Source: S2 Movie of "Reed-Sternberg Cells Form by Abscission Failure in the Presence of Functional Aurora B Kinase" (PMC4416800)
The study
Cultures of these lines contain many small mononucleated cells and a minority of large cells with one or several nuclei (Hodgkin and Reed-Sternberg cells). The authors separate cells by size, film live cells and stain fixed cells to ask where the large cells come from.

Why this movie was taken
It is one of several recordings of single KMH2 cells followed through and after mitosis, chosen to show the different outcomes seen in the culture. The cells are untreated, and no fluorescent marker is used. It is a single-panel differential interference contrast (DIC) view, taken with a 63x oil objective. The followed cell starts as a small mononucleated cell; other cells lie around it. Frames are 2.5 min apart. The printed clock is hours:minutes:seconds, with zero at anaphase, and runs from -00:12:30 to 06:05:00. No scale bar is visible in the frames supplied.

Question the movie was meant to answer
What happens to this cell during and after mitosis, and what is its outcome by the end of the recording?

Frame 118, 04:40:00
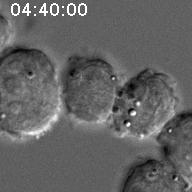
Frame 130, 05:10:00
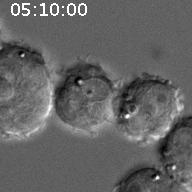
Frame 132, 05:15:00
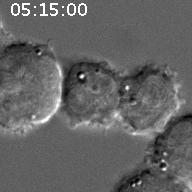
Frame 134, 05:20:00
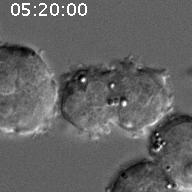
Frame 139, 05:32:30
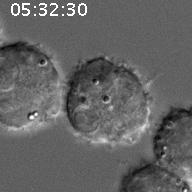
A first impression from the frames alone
Sisters re-fuse more than 5 h after anaphase, within about 10 min of a visible gap. Seen: the daughters part at 05:10:00 with their own borders, are in broad contact by 05:15:00, lose part of the border by 05:20:00, and form one nearly round cell by 05:32:30 that stays single to 06:05:00. Known: furrow regression after failed cytokinesis usually comes soon after mitosis, and abscission is usually complete well before this stage. Inference: either a thin midbody bridge survived into well-advanced interphase and then opened quickly, or two fully separated sisters underwent true cell-cell fusion. The published incomplete-abscission account favours the first, but this movie does not decide. What holds a bridge for hours and then releases it within minutes is unexplained.

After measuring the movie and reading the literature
Sister cells rejoin five hours after division
In one filmed Hodgkin lymphoma cell division, two sisters that had looked separate for about five hours opened into one another and became one round cell within about 20 minutes, an event the source paper itself shows and attributes to a thin bridge that had survived between them.

The tests that would decide the mechanism (membrane label, midbody marker, dye transfer) cannot be run on this single-plane film. What follows concerns one cell pair.

The event is real. The daughters of one KMH2 cell have separate outlines for about five hours. At 05:10 a narrow bright interspace lies between them, with small bright spots in its upper part. They touch at 05:12:30, share a broad contact at 05:15, and at 05:17:30 form a waisted pair with granules strung through the waist. By 05:22:30 no septum is seen. Aspect ratio is about 1.65-1.83 before contact and 1.05-1.23 from 05:30 to the end. No repeated frame or brightness step explains it. My neck and gap measurements failed their controls and are not used.

Is it fusion or close packing? Movie S4 is the warning: its sisters share an outline for hours, then round up apart at about 26 h. That pair stays elongated, with a septum in most frames; the S2 pair becomes round with granules across the border. A merged cytoplasm is likely, not proven: the film ends 35 min later, no granule was tracked across, and a genuine regression in S5 stays elongated, so shape alone is not a test.

Late merging is seen in 0 of 4 other movies, merging of any timing in 1 of 4. In that one, S5, sisters go from a narrow waist to a septum-free body within about three or four minutes near 00:38. So fast opening is ordinary in bridge regression, but S5 says nothing about survival for hours. That has precedent elsewhere: fibre-treated human cells regress 4-16 h into cytokinesis, one pair after 7 h.

The source paper reports this cell. Fig 1B shows the same times and marks a bridge at 00:35 and 05:10; the text gives 3.2% of 250 cells. Fig 2 shows thin bridges in fixed cells of unknown age. Event, timing and preferred explanation are in print.

One point weakens the published account. At 00:50-00:55 the sisters stand apart with no filament resolved, and the panel labelled 05:10 looks like the 05:07:30 frame, where the cells touch. True fusion is not excluded. Two adjacent cells did not fuse with the daughters, which is weak evidence against it. I give bridge regression 0.75, true fusion 0.13 and pseudo-fusion 0.09.

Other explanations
(1) True fusion of fully separated sisters, about 0.13. For: gaps at 00:50-00:55 and 05:10 without a resolved bridge; opening follows renewed contact. Against: the adjacent left and right cells, close to or touching the daughters for much of the film, did not fuse (0 of 2), but they are not always in contact and this is weak evidence. A single plane can miss a bridge. (2) Pseudo-fusion with two intact membranes, about 0.09. For: S4 has a common outline for many hours before the sisters round up apart, and S2 ends 35 min after rounding. Against: S4 keeps a visible septum in most frames and stays elongated (about 1.5-1.9 in masks judged clean by eye), while S2 becomes round, without a septum, with granules across the border. Caution: S5, a genuine regression, stays elongated to 02:02, so roundness is not a general test of fusion; in S4 granules also cluster near the septum, and no individual granule was tracked from one S2 sister into the other. (3) One cell over the other or focus change, about 0.03. Against: both nuclear outlines stay in plane at frames 133-135 and the common outline forms at the waist.

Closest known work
Nearest: PMC4416800, the source (opened): same cell, event and explanation. Next: PMC4891019 (opened in part): chrysotile-treated RPE-1 and LC-HK2, about 20% of mitotic cells regress 4-16 h into cytokinesis; one pair 'approached and fused' after 7 h; some fused after the bridge 'seemed to be resolved'. Same lateness and appearance; differs in treatment and cell type. PMC5432067 (opened in part): states that giant Hodgkin cells arise by incomplete cytokinesis and re-fusion of tethered sisters, citing Rengstl 2013; that paper (PMC3870723) could not be opened, so its delay times are unchecked. PMC5823655 (opened in part): suspended fibroblasts keep an ingressed bridge after midbody loss, septin proposed; regression mostly did not follow. PMC4751386 (opened in part): osteoclast precursors, incomplete cytokinesis and cell fusion. Left as new: nothing about the event; only the note that the clearest gap frames are not in Fig 1B.

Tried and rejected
Neck width by watershed and column profile, and gap width by low-gradient runs: each failed its visible controls. Automatic granule list too noisy for tracks. Several S2 and S4 masks caught one daughter or a neighbour and are set aside. Pixel match of Fig 1B to the movie not possible, figure file absent from the sandbox; match is by eye. My earlier wording that neighbours stay in contact for hours was too strong: they are often close, not always touching. Searches: checks.

